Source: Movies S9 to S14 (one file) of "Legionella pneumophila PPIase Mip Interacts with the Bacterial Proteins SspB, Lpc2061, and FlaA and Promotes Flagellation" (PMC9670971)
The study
Mip is a surface peptidyl-prolyl isomerase (PPIase) and virulence factor that forms homodimers. The authors look for bacterial proteins that bind Mip and test whether Mip affects flagella and motility.

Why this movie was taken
To compare swimming between strains. Wet mounts of live broth cultures (stationary phase) were viewed by phase contrast at 320× and recorded with a phone camera; no fluorescent marker. The bright disc is the microscope field, the small rods are bacteria. Clips follow one another, with the strain printed at top left: the first is wild type (M9), the last Mip D142L (M14, 6.2% PPIase activity). Those between should be the mip deletion, Mip Y185A (2% activity), monomeric Mip (77-213, 100% activity) and the flaA deletion, which cannot make flagellin (negative control); their order is unsure. Wild type and deletions are listed as strain Corby, Mip variants as Philadelphia 1 JR32. Frame interval and scale are not given.

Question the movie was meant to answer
Do the bacteria of each strain show rapid, directed movement, and does this differ between strains?

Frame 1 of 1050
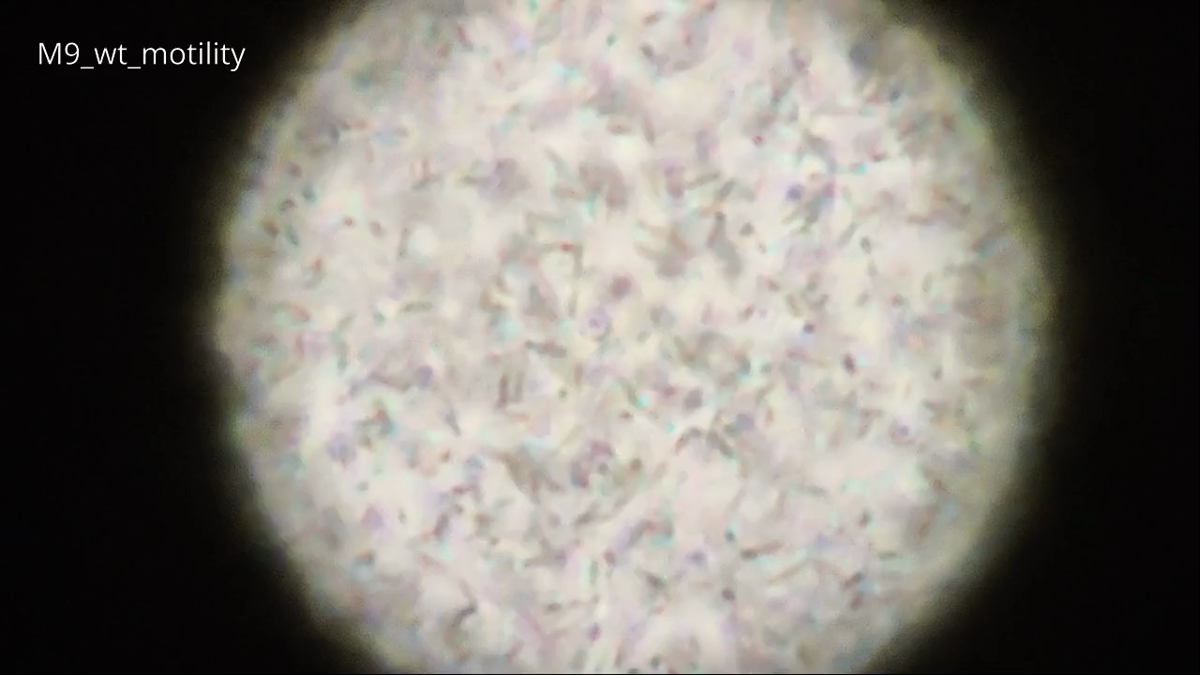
These wild-type *Legionella pneumophila* come from a stationary-phase broth, the stage at which, from other work, nutrient shortage pushes the species from replication into its transmissive form. The cells then switch on the flagellar cascade, ending in sigma factor FliA and the flagellin FlaA, and build usually one polar flagellum. A rotary motor at its base, driven by ions crossing the inner membrane, turns the FlaA filament and pushes the rod forward.

Mip is a homodimeric surface protein whose PPIase domain speeds rotation of the bonds before prolines, which can help partner proteins fold or change shape. If Mip acts on a flagellar part or its assembly, losing Mip, its catalysis or its dimer form could impair swimming. The flaA deletion sets the floor: without a filament, only Brownian jiggling and fluid drift should remain.

Here the wild-type culture is dense and mostly single-celled. Short rods point in every direction, some look like dots, probably because they stand end-on, and blurred ones lie above or below focus, so the cells are suspended through the fluid rather than settled in one layer. Flagella are too thin to see here, and one frame cannot show swimming; that needs cells changing place along directed paths, faster than their neighbours drift.

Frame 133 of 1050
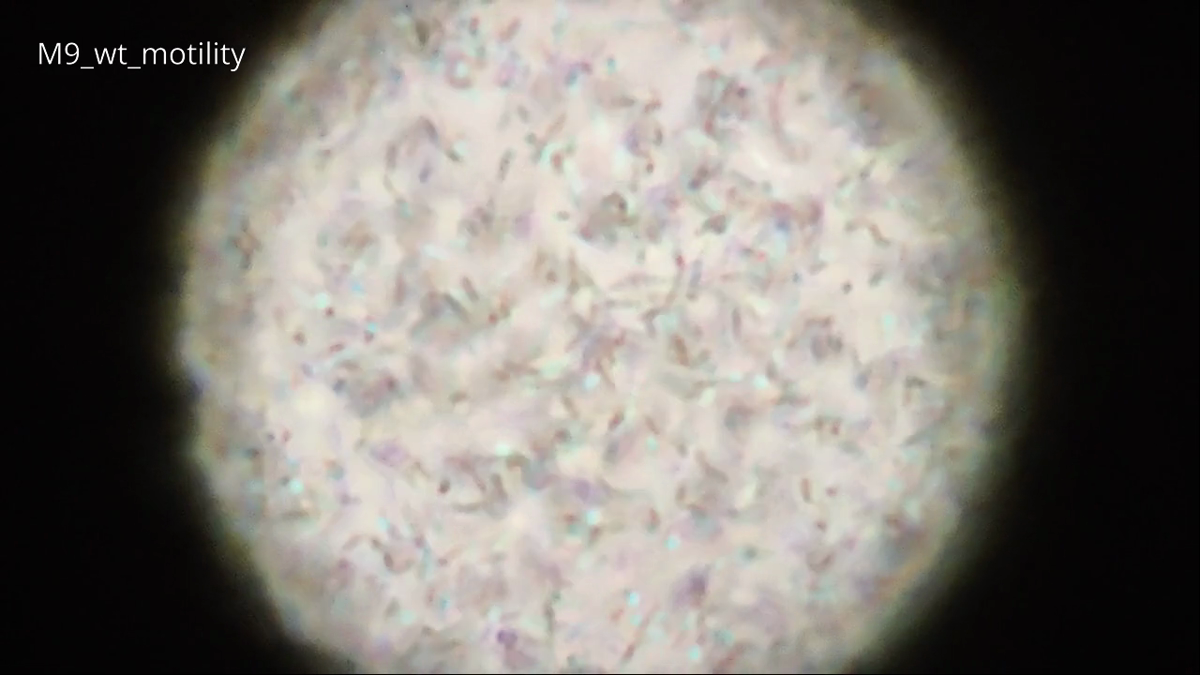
The wild-type cells drift together and, within that drift, jostle independently. Rods in every part of the field share one slow slide, several rod lengths by now and more than the illuminated disc moves, so a gentle current or a creeping slide carries the whole suspension. Besides this, each rod that can be followed shifts by roughly a quarter of its length every two frames, turns, and tips between rod and dot. Within 20 frames almost no cell is still beside its former neighbours, while overall density holds.

So the cells are free in the fluid, not stuck. Their steps keep no direction, though: the heading of one step does not predict the heading a few frames later, as expected for Brownian buffeting. No steady run stands out from chance. Had about an eighth of the sharp cells swum straight at half a rod length or more every two frames, it should have, but a smaller or faster-turning minority of swimmers could hide in so crowded and blurred a layer. Polar-motor thrust is therefore possible but not shown.

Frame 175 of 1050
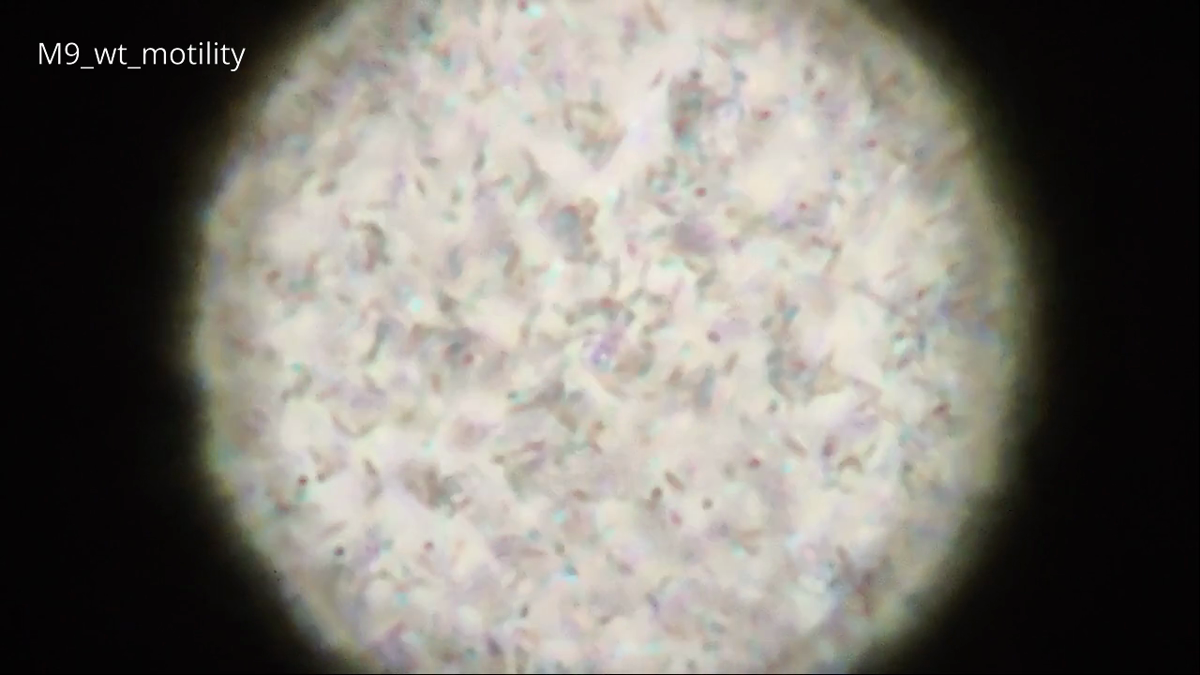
The wild-type cells keep up the same activity, with no sign of slowing or settling: followed rods go on jostling and tipping in place of one another, almost none stays beside the same neighbours for 20 frames, and their density holds. The shared slide also continues. The hazy patch above the centre, probably a loose clump, drifts in the same direction as the rods around it, whereas the small ringed mark near the centre stays put while cells pass and is probably a flaw in the optics. Neither therefore argues against a current.

Free, lasting movement is what a living suspension would show, but it does not need motors. Brownian buffeting on top of a slow current would probably replace neighbours in the same way, and the steps still have no lasting direction. Whether FlaA filaments add thrust needs a cell that runs past its neighbours, or a filament-less strain seen equally free in the fluid.

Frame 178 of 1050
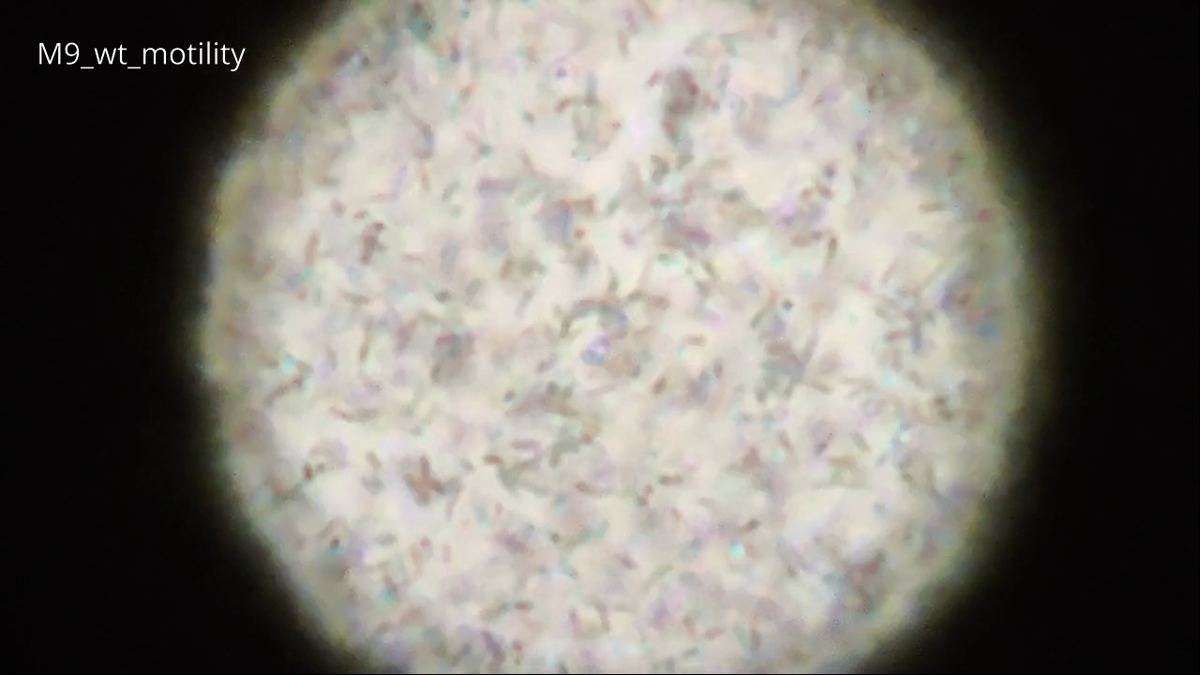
Over these three frames the wild-type cells simply have little time to move. In the lower-left part of the field a dark pair of cells, a lone dot-like cell and a curved cell or short chain keep nearly the same arrangement, and their small common shift largely matches that of the disc. The hazy patch beside them resolves into several touching rods as the focus sharpens, so it is a small cell cluster. The lone dot and one of the pair look more rod-like, probably because end-on cells tip over or come into focus.

This brief stillness does not mark a stuck or non-flagellated fraction. Freely moving rods in this culture shift only about a quarter of a rod length in such an interval, and over a longer stretch hardly any keeps its neighbours. A few cells, such as those at the cluster, could be held to the glass, but three frames cannot tell. None makes a clear directed run.

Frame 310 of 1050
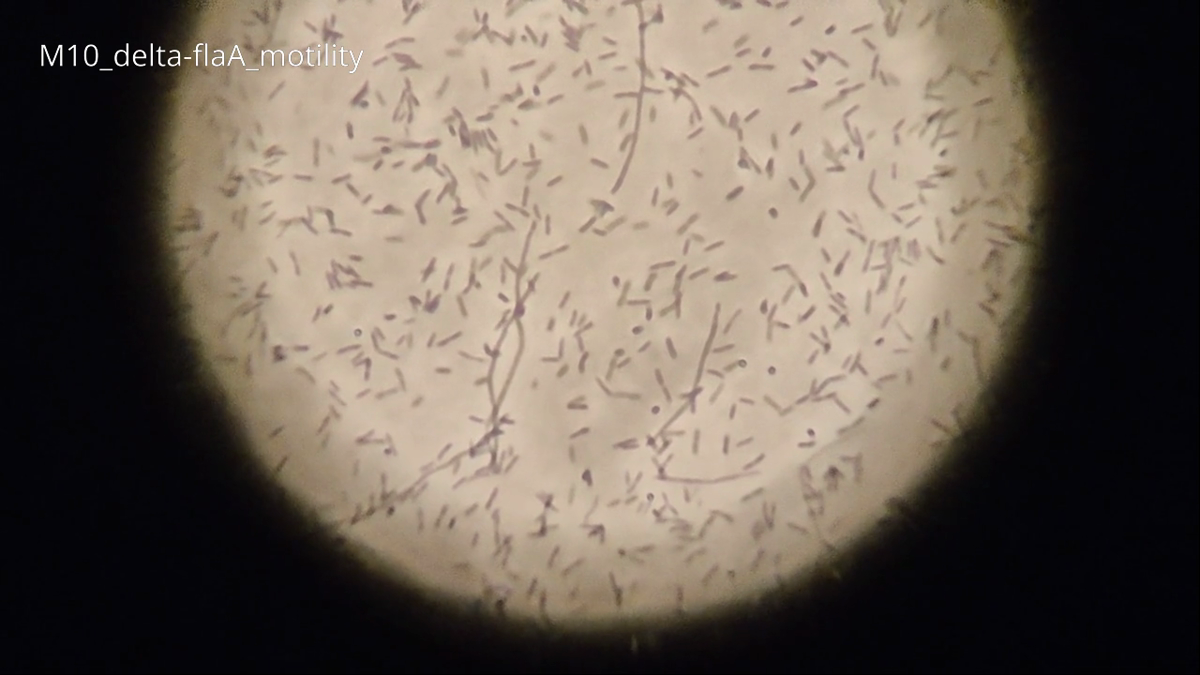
The culture is now the flaA deletion, and its cells do not swim. Without flagellin the polar motor has no filament to turn, so no thrust is expected. The rods keep their places and angles from the first sampled moment of this clip to the last: after 20 frames about nine in ten are still beside the same neighbours, against almost none in the wild type. A V-shaped pair, a small group near the edge and the dot-like cells all stay recognisable, apart from a small shift shared with the disc.

The contrast is large, but it compares held cells with free ones and so does not show that the wild type swims. Most of these rods lie sharp in one layer and move far less than the Brownian jiggling expected of rods in fluid, so many have probably settled or stuck to the glass. A missing filament alone should not stop that jiggling.

Several cells are long filaments, some roughly ten rod lengths, probably grown without completing division. Filamentation is known in *Legionella*, so it need not result from losing flaA.

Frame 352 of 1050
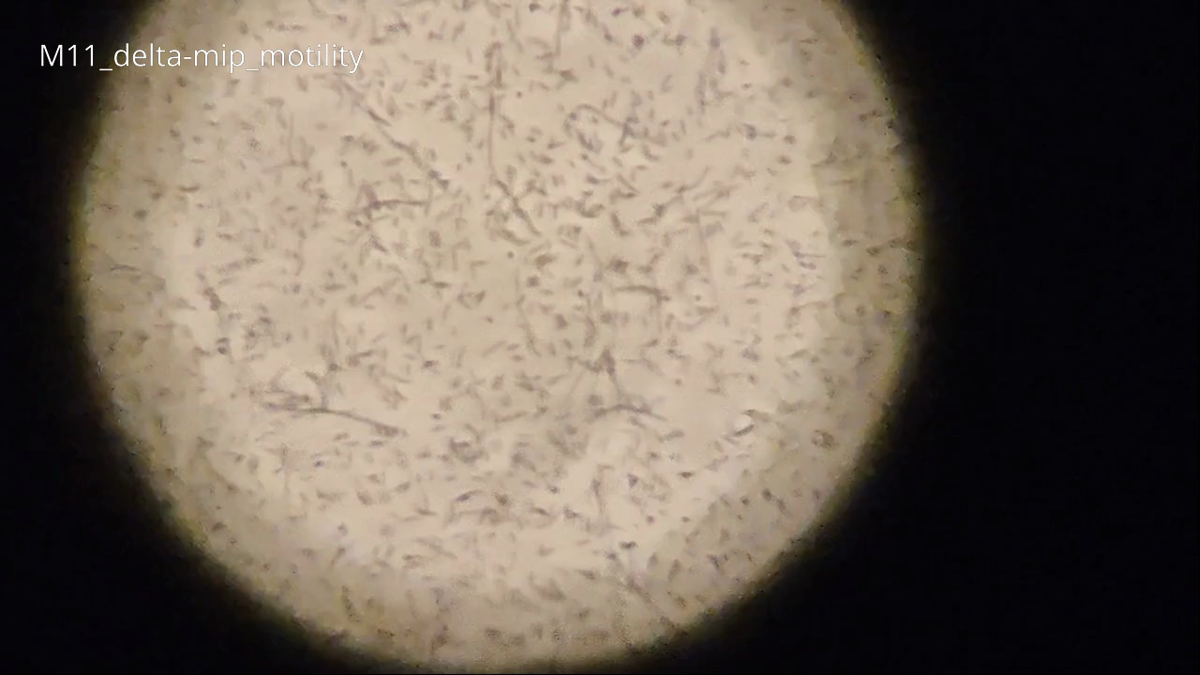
The flaA-deletion cells stay in place to the end of their clip: neighbouring rods, filaments and dot-like cells keep their arrangement throughout, with no thrust and hardly any jiggling. That extends the no-filament baseline but, as these cells may be stuck, does not set the Brownian floor.

The culture is now the mip deletion, whose cells lack Mip's catalysis and its dimer together. FlaA is still encoded, so any swimming defect would have to come from somewhere else, for example flagellar gene expression, filament assembly or motor function. This single frame cannot show which way the cells behave. The rods are dense and point in all directions, and their blur could be focus or video compression at the clip's start, so it is not evidence of swimming.

Long filamentous cells occur here too, which supports the earlier view that filamentation does not require losing flaA.

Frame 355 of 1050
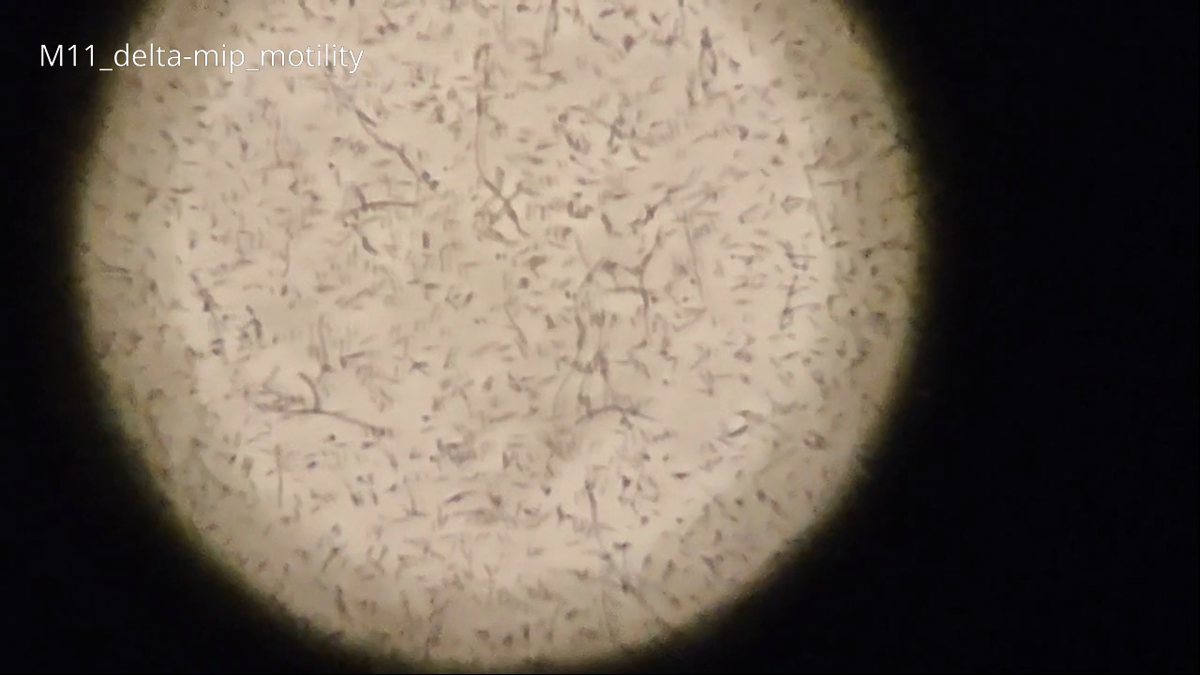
The mip-deletion cells show no clear directed swimming over these three frames. The long filamentous cells, including the forked group near the lower left, keep their shapes and contacts, and the pair of dot-like cells and several short rods beside them hold the same arrangement, apart from a small shift shared roughly with the disc. The fork is probably several filaments crossing or stuck together, since *Legionella* is not known to branch.

The blur seen at the clip's start clears while these cells stay put, supporting focus or compression as its cause. Rods that seem to darken or appear, such as those just above the fork, therefore cannot be counted as swimmers.

This does not yet show that losing Mip impairs motility. Filaments are large and may be stuck, so they say little about single rods, and at an ordinary phone frame rate even a swimmer would probably advance only about a body length or so. Some wild-type cells also held still over a similar interval.

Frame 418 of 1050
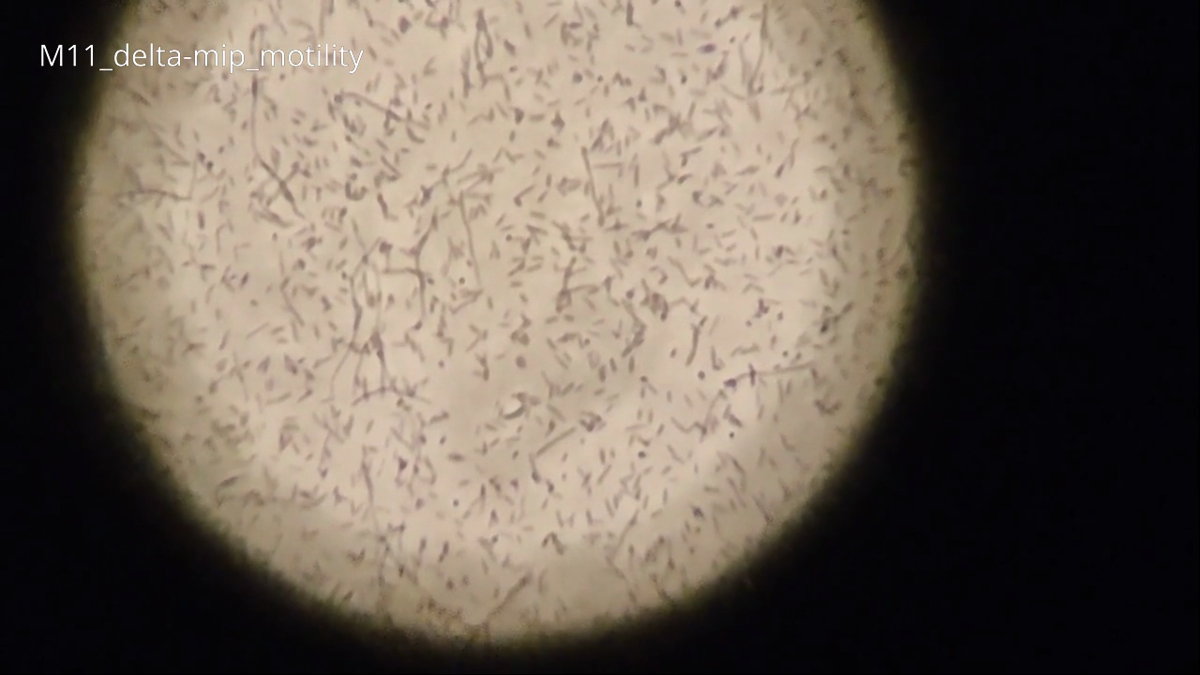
The mip-deletion cells still show no directed swimming, and now over a longer stretch. Midway the whole population slides sideways together and smears, while the illuminated disc stays nearly in place. That is the slide being moved, not cells swimming: the H-shaped filament group, the crossing filaments and several small cells travel the same distance without rotating, and flow would probably have turned or bent the filaments. Once this stops, short rods, dot-like cells and the long filament near the edge keep the same arrangement over several sampled moments, with hardly any jiggling.

So single rods, not just filaments, now resemble the flaA deletion rather than the reshuffling wild type. Losing Mip might reduce filament assembly, motor function or flagellar gene expression, but these frames cannot separate those. As with flaA, such stillness suggests that many cells lie stuck or settled on glass, which could hide working flagella. The result therefore fits a motility defect but does not prove one.

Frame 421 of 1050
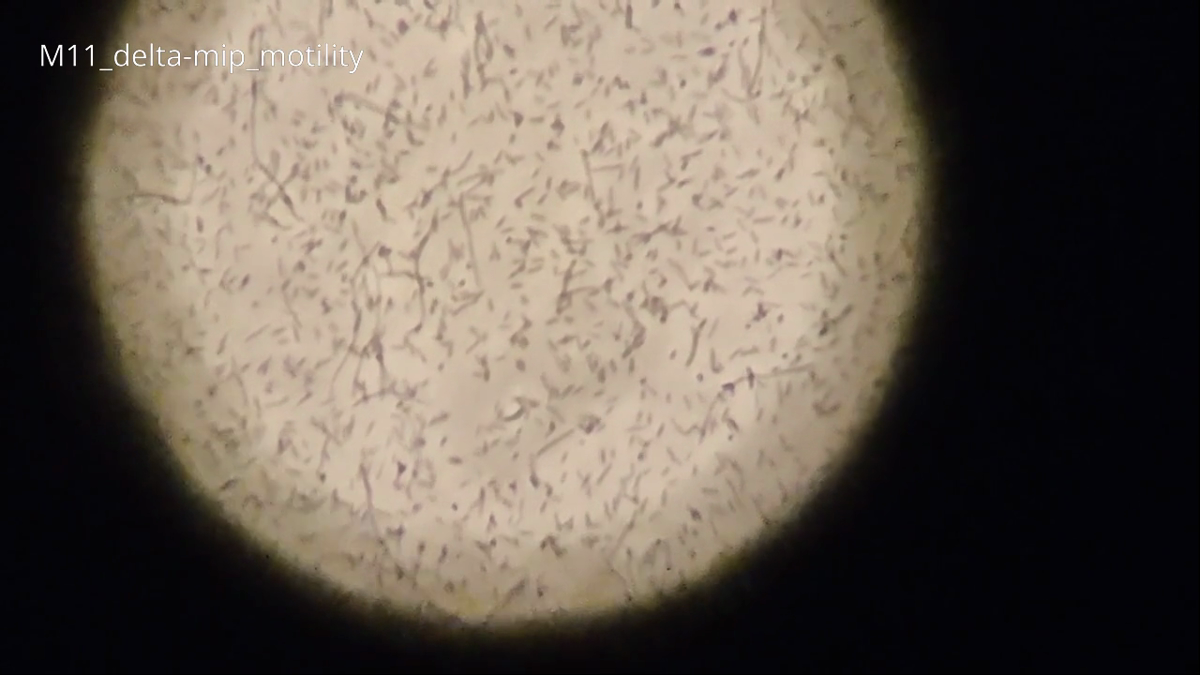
The mip-deletion cells still do not swim: over these three frames the H-shaped filament group, the crossing filaments and the short rods and dot-like cells around them keep the same positions and angles. No rod makes a run past its neighbours. Cells at the lower rim drop from view only because the edge of the illuminated disc slides across them while the population stays put. The disc is therefore a poor reference for movement, and each cell is better judged against its neighbours. Some rods and dots also fade as the picture softens, so they cannot be counted as departures.

This extends the stillness without changing the reading. Such stable contacts suggest that many cells are settled or stuck to the glass, where even a working polar motor might not move them. A defect in flagellar assembly or rotation remains possible, but so short an interval adds little evidence for it.

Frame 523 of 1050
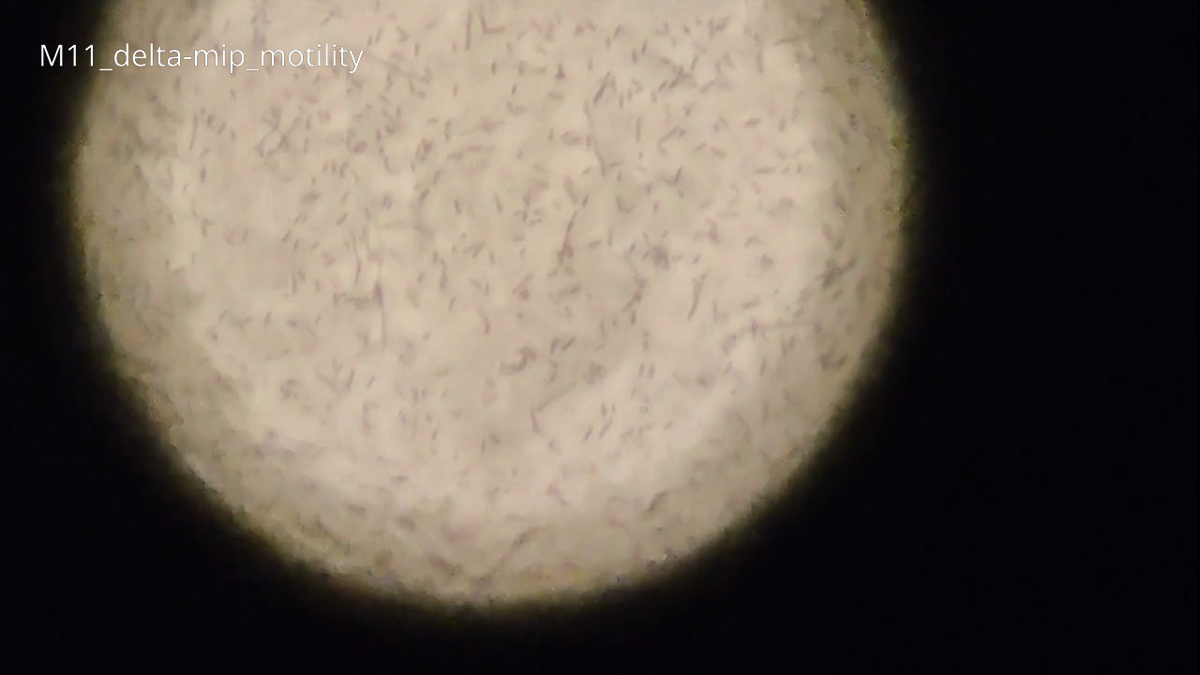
The mip-deletion cells remain without directed swimming, and this now seems to hold at more than one depth. The picture blurs and then clears on a partly different set of short rods, while the bent cell and the long filament with cells attached near the edge stay in place. A change of focus best explains this, since the newly sharp rods then keep their positions and angles through four sampled moments. Nothing runs past its neighbours, and the last fade again affects cells across the field, so it is not departure by swimming.

Cells just above or below the first plane are therefore also still, which makes a single settled layer a less complete explanation. The filaments and rods may instead be held in a thin, crowded film near the glass. That would hide working motors as well as missing ones, so a defect in filament assembly, rotation or flagellar gene expression remains plausible but unproven.

